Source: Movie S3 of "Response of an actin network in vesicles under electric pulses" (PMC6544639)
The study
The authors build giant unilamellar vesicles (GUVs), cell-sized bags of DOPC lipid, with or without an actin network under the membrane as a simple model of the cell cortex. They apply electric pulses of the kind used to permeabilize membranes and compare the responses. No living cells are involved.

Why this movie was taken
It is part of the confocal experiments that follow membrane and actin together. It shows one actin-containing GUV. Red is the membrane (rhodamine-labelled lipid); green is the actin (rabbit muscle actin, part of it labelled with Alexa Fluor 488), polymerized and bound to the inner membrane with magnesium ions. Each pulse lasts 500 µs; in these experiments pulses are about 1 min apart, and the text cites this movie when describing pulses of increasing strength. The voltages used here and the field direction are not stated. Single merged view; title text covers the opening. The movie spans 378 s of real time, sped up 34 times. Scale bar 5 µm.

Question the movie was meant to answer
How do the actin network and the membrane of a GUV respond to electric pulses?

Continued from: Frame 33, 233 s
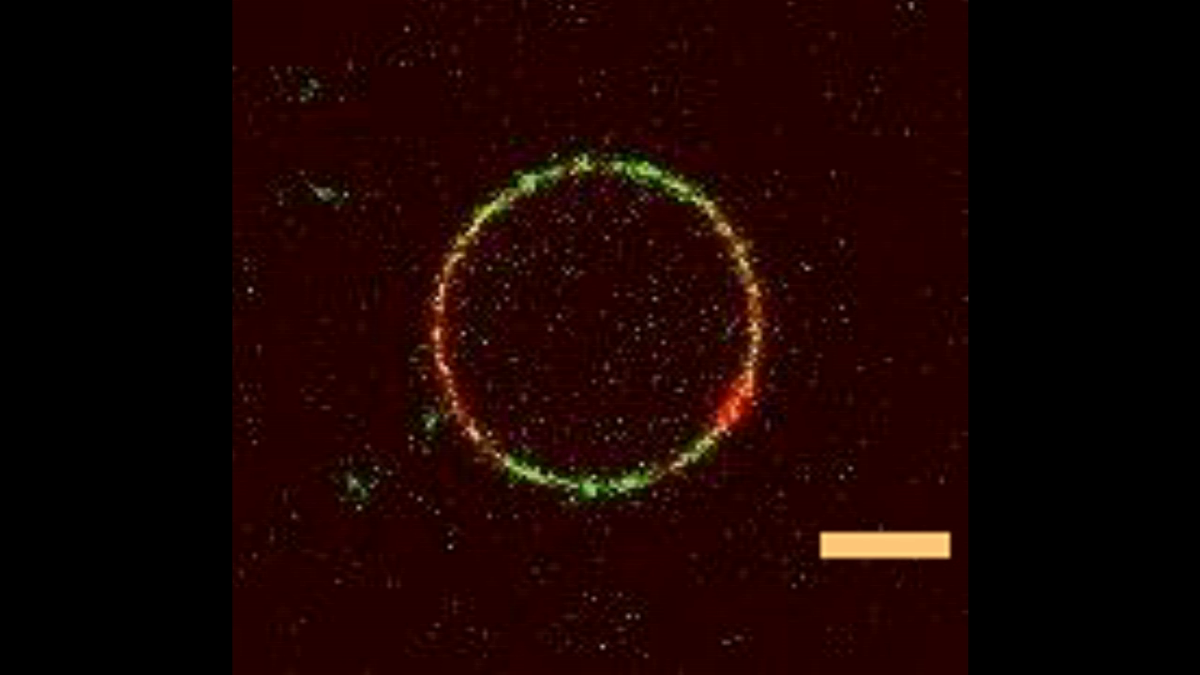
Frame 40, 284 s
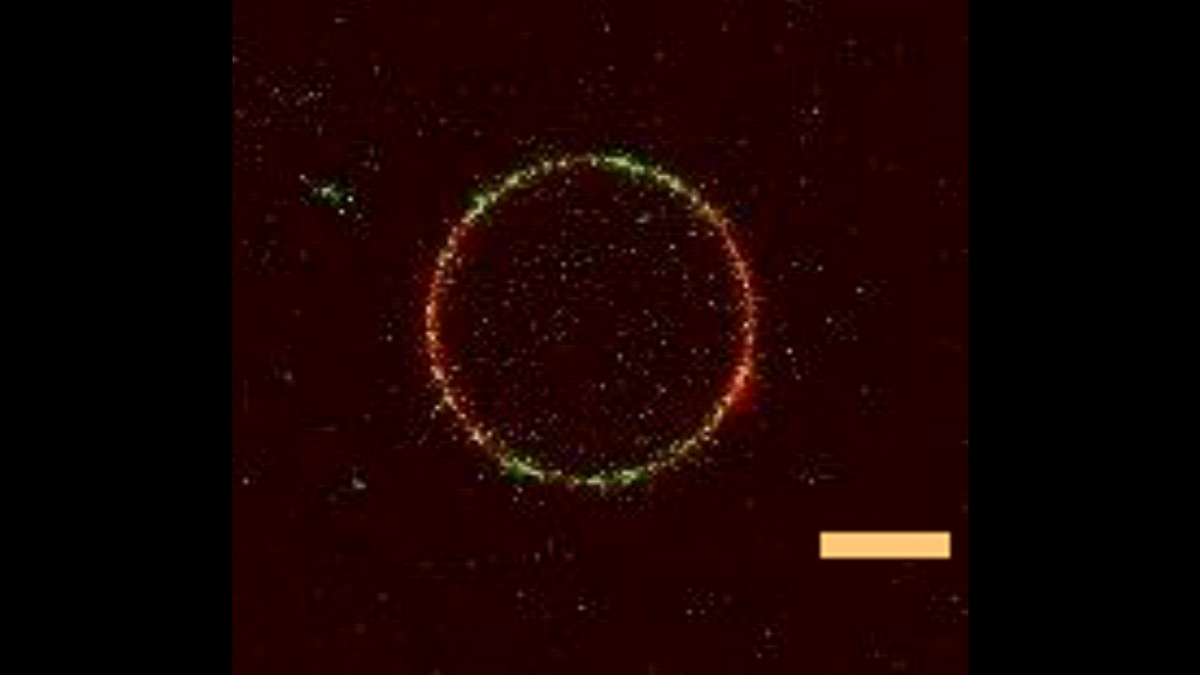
The vesicle is still a closed, round sac, but its actin signal falls by about a quarter between 247 and 284 s. The fall starts between 247 and 254 s and is strongest on the upper clump-bearing flank, which loses about half its actin and becomes lipid-dominated. The lipid rim also dims, by roughly a sixth, so part of the change is shared, from bleaching of both labels or a slightly different optical section. The extra fall in actin could include filament loss, but no pulse is labelled here, and the diameter shows no step like those after earlier pulses.

Between about 247 and 269 s the vesicle also rotates by about 6° in the image plane and shifts sideways by about 0.2 µm. The lipid clump and the fine pattern of actin patches turn together by the same angle. The clump is therefore not sliding past the actin; membrane feature and filaments move as one body, as expected if the shell is still attached. A slow turn or drift in the surrounding fluid is enough to cause this.

The lumen gains no clear actin.

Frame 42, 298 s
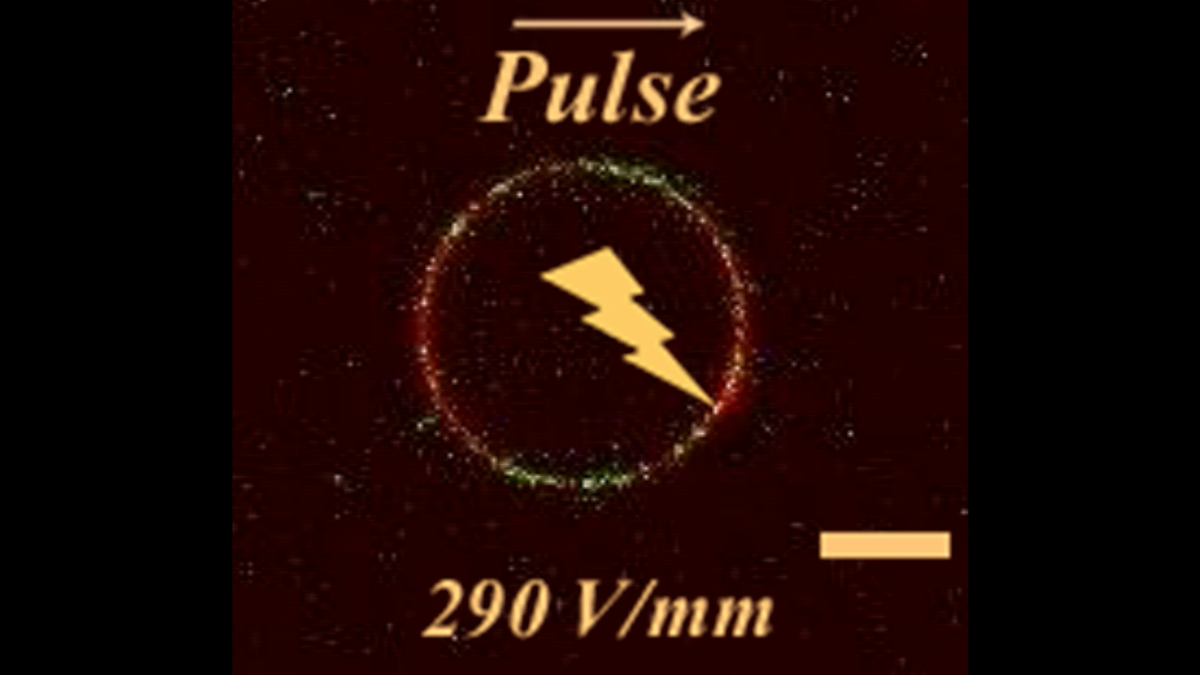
The vesicle reaches the 290 V/mm label as a closed, round sac, but the response seen after earlier pulses appears just before the label. Between 284 and 291 s the diameter drops by about 0.06 µm, or 0.5%, and the lipid clump brightens by about 40% and lies closer to the membrane. The 290 V/mm pulse, or an unlabelled one, may have fallen there; 291 s fits the roughly 58 s rhythm of the earlier first views after a pulse. The movie cannot settle this.

Actin on the clump-bearing flank stays weak through 291 s, with little of its pre-254 s signal back. By 298 s actin is weak from the top toward the actin-poor flank as well, and the clump has dimmed again. Lipid dims by about a tenth in the same step, so altered focus or image brightness explains part of this.

The whole vesicle also moves about 0.3 µm sideways, opposite to the arrow, between 291 and 298 s. A pulse could push it by electrophoresis or fluid flow, but drift is equally possible, given similar shifts earlier without a label. A fully charged bilayer would reach about 2.7 V at the poles, yet no pore is visible.

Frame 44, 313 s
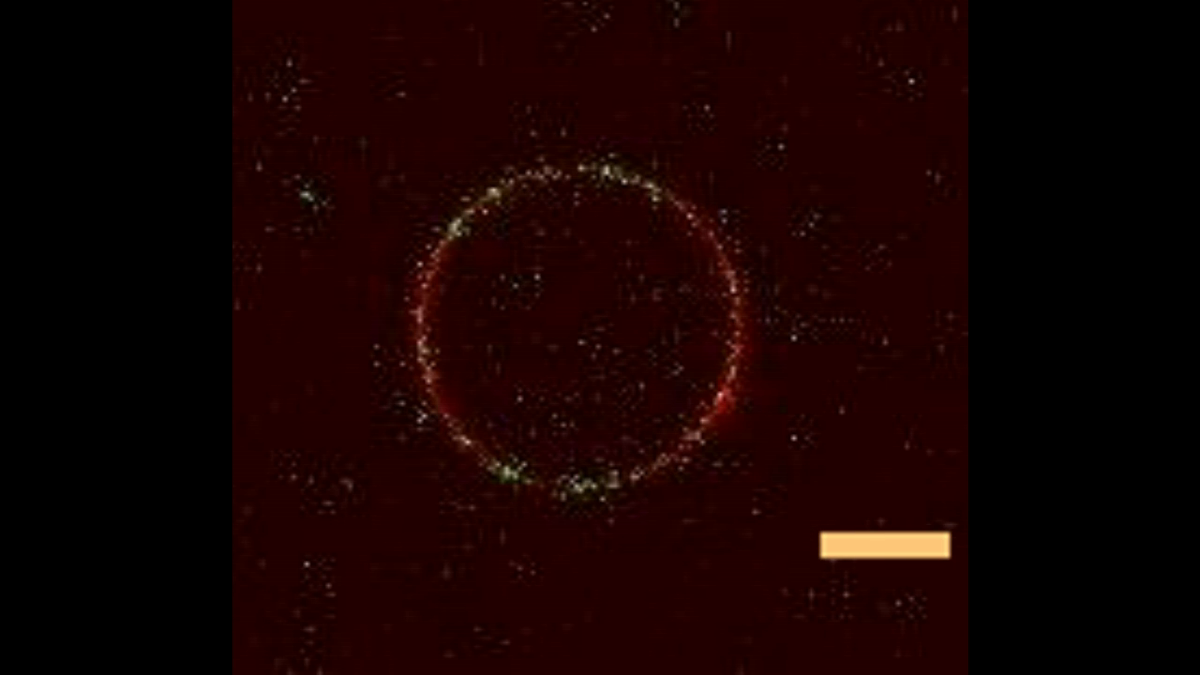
The vesicle is still a closed, round sac in the first fresh view after the 290 V/mm label, with a continuous lipid rim. Its diameter is within 0.3% of the last view and the lipid clump does not brighten, so the response that followed earlier labels is missing here. It appeared at 291 s instead, which again suggests that the pulse may have come before its label.

The actin left on the membrane is much fainter and more broken up, down by about a third. The lipid rim dims by almost as much, so most of this step is shared by both labels and is better explained by focus, bleaching or image brightness than by filament loss. The exception is the clump-facing half of the top arc and the upper part of that flank. Actin there falls by more than half, clearly more than the lipid, so local breakage or detachment remains plausible.

Actin has not recovered on the other side of the top either. The low patch still stands out, with a gap before the bottom arc. The lumen shows only scattered speckle like that outside, so released actin is not detectable, though it could be too dilute to see.

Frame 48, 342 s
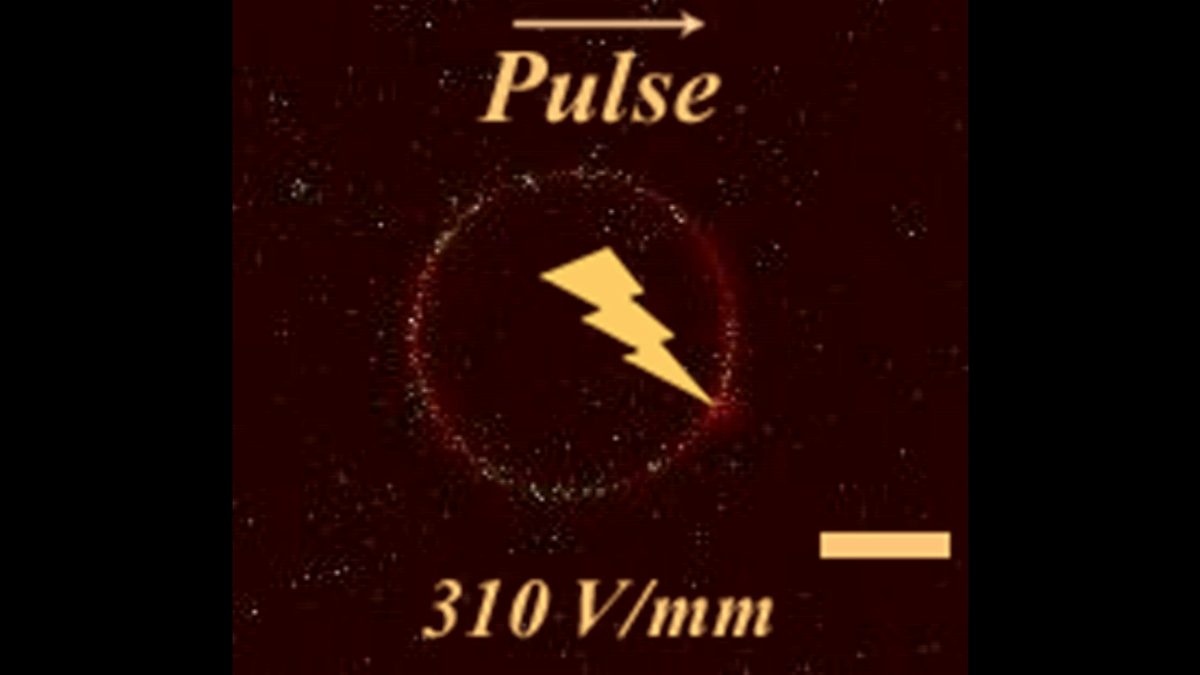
The vesicle reaches the 310 V/mm label as a closed, round sac of unchanged diameter, with a shell that now carries only faint, beaded actin. Between 313 and 342 s actin on the rim falls by more than a third while the lipid rim falls only about a tenth, so this loss is mostly specific to actin. Gradual filament loss could produce it, but so could faster bleaching of the actin label. The low patch no longer stands out from 320 s on, and the bottom arc has lost its dense clusters.

The upper clump-facing flank stays lipid-dominated, with only isolated actin beads. By 342 s its rim is also blurred, so a tilt or focus change contributes there.

The vesicle again shifts about 0.3 µm opposite to the arrow, between 334 and 342 s, as it did at the 290 V/mm label. Earlier labelled views came before the changes in diameter and clump, so this one may also precede its pulse; drift or flow then explains the shift better than a push by the field.

A fully charged bilayer would reach about 2.8 V at the poles, yet no pore is visible, and the lumen speckle resembles that outside.

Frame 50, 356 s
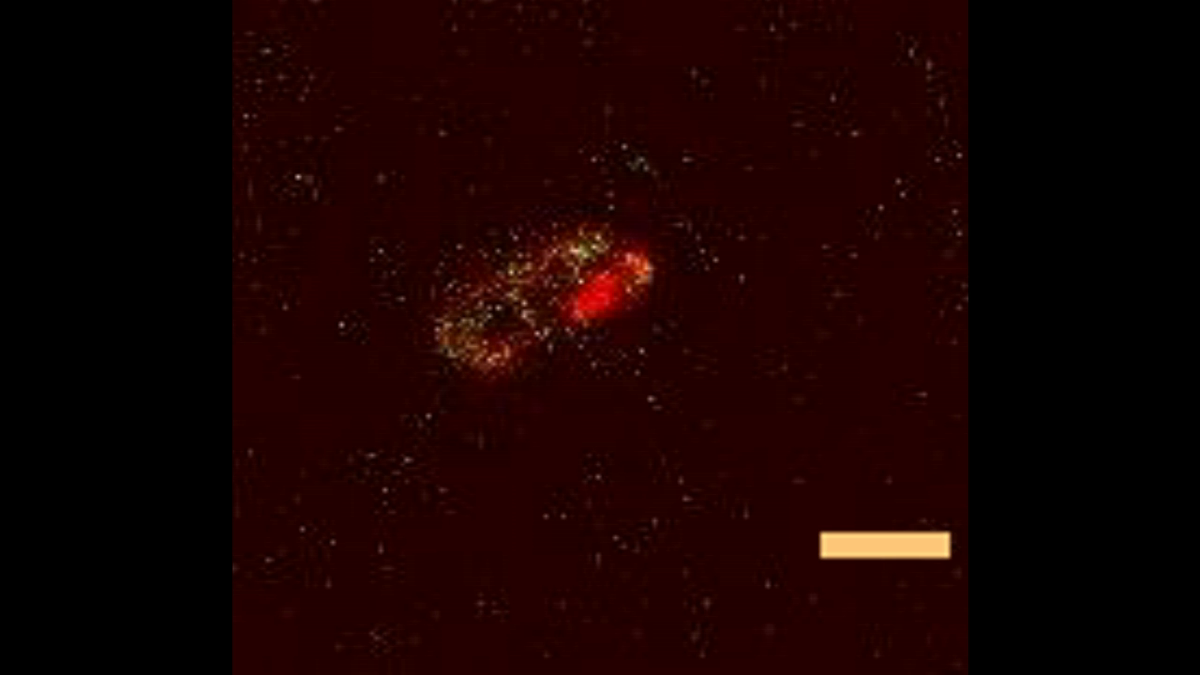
The vesicle has collapsed. In the first fresh view after the 310 V/mm label it has lost its round rim and shrunk into a crumpled, oblique body about 9 by 5 µm, inside its former outline and with its centre about 2 µm further toward the side the arrow comes from. Probably one or more pores grew instead of resealing, so tension was lost and the contents leaked out, but no pore is visible and the collapse itself falls between views. In other work, charged vesicles burst this way within a few hundred milliseconds while neutral ones resealed (PMC8188222), so weakening by earlier pulses or the bound actin may have mattered here.

Actin stays in the remnant, mixed with lipid, so some of the network probably remained bound and folded with the membrane; a fluid bilayer alone would tend to round up again. The dense lipid mass at one end may be folded bilayer, possibly including the old clump. The remnant's outline is too small for all the original membrane as one smooth layer, so the rest is folded, shed or out of focus. Total lipid signal is higher than in the last round views, which favours folding for at least part of it.

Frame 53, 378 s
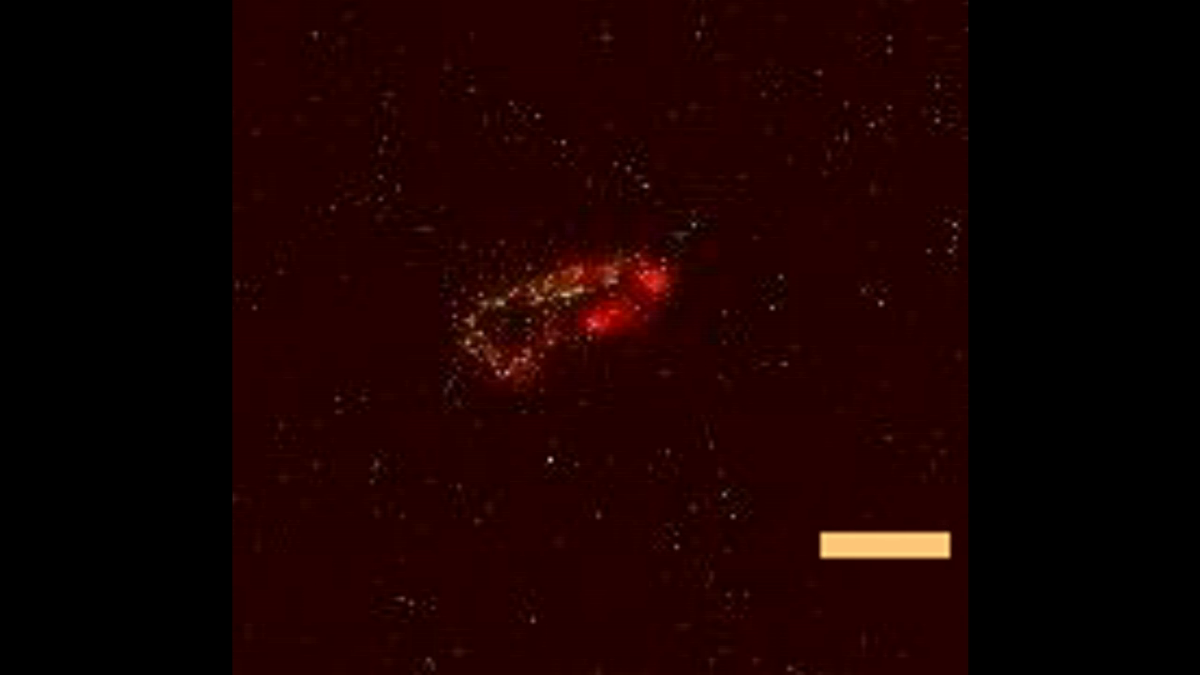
The collapsed vesicle does not recover: over 22 s it stays about 9 µm long and neither rounds up nor visibly disperses. A free fluid bilayer that had resealed with enough trapped volume should relax much faster, so the remnant is probably too deflated, held by bound actin, or both.

Actin and lipid remain associated, with a beaded actin-lipid rim bending around a dark pocket at one end. "Crumpled" was therefore too simple; part of the remnant resembles a flattened, hollow sac, although whether it is sealed is unclear.

At the other end, the dense lipid mass progressively resolves into two lobes, while actin at the tip gives way to lipid after 356 s. Folded membrane may be flowing apart, but the remnant also tilts and drifts about 1 µm, so a changing optical section could contribute.

The shell did not prevent failure under repeated, increasing pulses, yet some of it outlasted the collapse. Without an actin-free comparison here, its protective effect cannot be judged.

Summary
This vesicle is a DOPC bilayer with actin held on its inner face, probably through magnesium bridges. A pulse charges the bilayer and stresses it most at the poles facing the electrodes. With no motors or repair proteins, its responses depend on physics: lipid flow, pores opening or closing, and filaments breaking or detaching.

The vesicle stayed a closed, round sac about 12.5 µm across through five labelled pulses, from 220 V/mm (about 51 s) to 290 V/mm (about 298 s), but it shrank in small steps. Its diameter was level between pulses and dropped by about 0.1 µm in the first view after the 235, 250 and 270 V/mm labels (124, 182 and 233 s), with a further drop at 291 s, just before the 290 V/mm label. The total was about 2.6%. At each of these steps the lipid clump brightened and lay closer to the membrane, then usually dimmed or bulged out again. Pores were probably open briefly, but none was seen.

Rim actin relative to lipid fell by about 40% by 247 s, while the lipid rim stayed steady, and by about 70% by 342 s. After 247 s the lipid dimmed too, by about half. The lumen did not gain actin.

Between the views at 342 and 356 s, around the 310 V/mm label, the vesicle collapsed to a body about 9 µm long. It had not recovered by 378 s, and its remaining actin stayed mixed with lipid.

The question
The membrane answered most pulses with a small loss of apparent size and a change in its lipid clump, kept or regained a round form up to 290 V/mm, then failed around 310 V/mm. The actin network faded and became beaded but partly remained bound to the collapsed membrane.

The movie answers partly. It shows survival (65, 124, 182, 233 and 313 s) and collapse (342 versus 356 and 378 s) clearly. The size steps match known lipid loss: fluid vesicles given 500 µs pulses shed vesicles and tubules and stay round (PMC5859178). No shedding is resolved here, though, and an out-of-plane shift totalling about 1.4 µm could mimic the shrinkage. Actin loss is poorly tied to the pulses despite the title's "disruption": total rim actin barely changed across the 220 to 270 V/mm labels, its sharpest early fall came between them (87 to 94 s), and the large fall after the 290 V/mm label was mostly shared by lipid. Bleaching remains a strong alternative. The views miss sub-second events, and one vesicle cannot separate a voltage threshold from accumulated damage, or show whether actin protects.

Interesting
1. The lipid clump responded to pulses in a repeating cycle: bright and flat against the membrane just after, usually dimmer and bulging outward within about a minute, with diameter steps from the second pulse on. The timing link is strong; membrane expelled into the clump is a guess. The same signature at 291 s suggests that the 290 V/mm label may be late. Test with z-stacks around each pulse and a vesicle imaged without pulses.

2. The vesicle moved about 1.2 µm opposite to the arrow between 0 and 298 s. Nearby specks also moved, by roughly 0.5 to 1 µm and not all the same way, so drift or flow is as likely as electrophoresis. It also turned about 6° between 247 and 269 s, with clump and actin patches turning together, which shows that the network and this membrane feature moved as one body. Test by reversing the field and running no-pulse controls.

3. The strongest actin arcs lay at the top and bottom before any labelled pulse, where lipid was weakest. Opposite patterns in two dyes fit light polarization acting on differently oriented labels, but uneven filaments remain possible. The finer patches kept their places for more than three minutes. Test by rotating the polarization and staining actin independently.

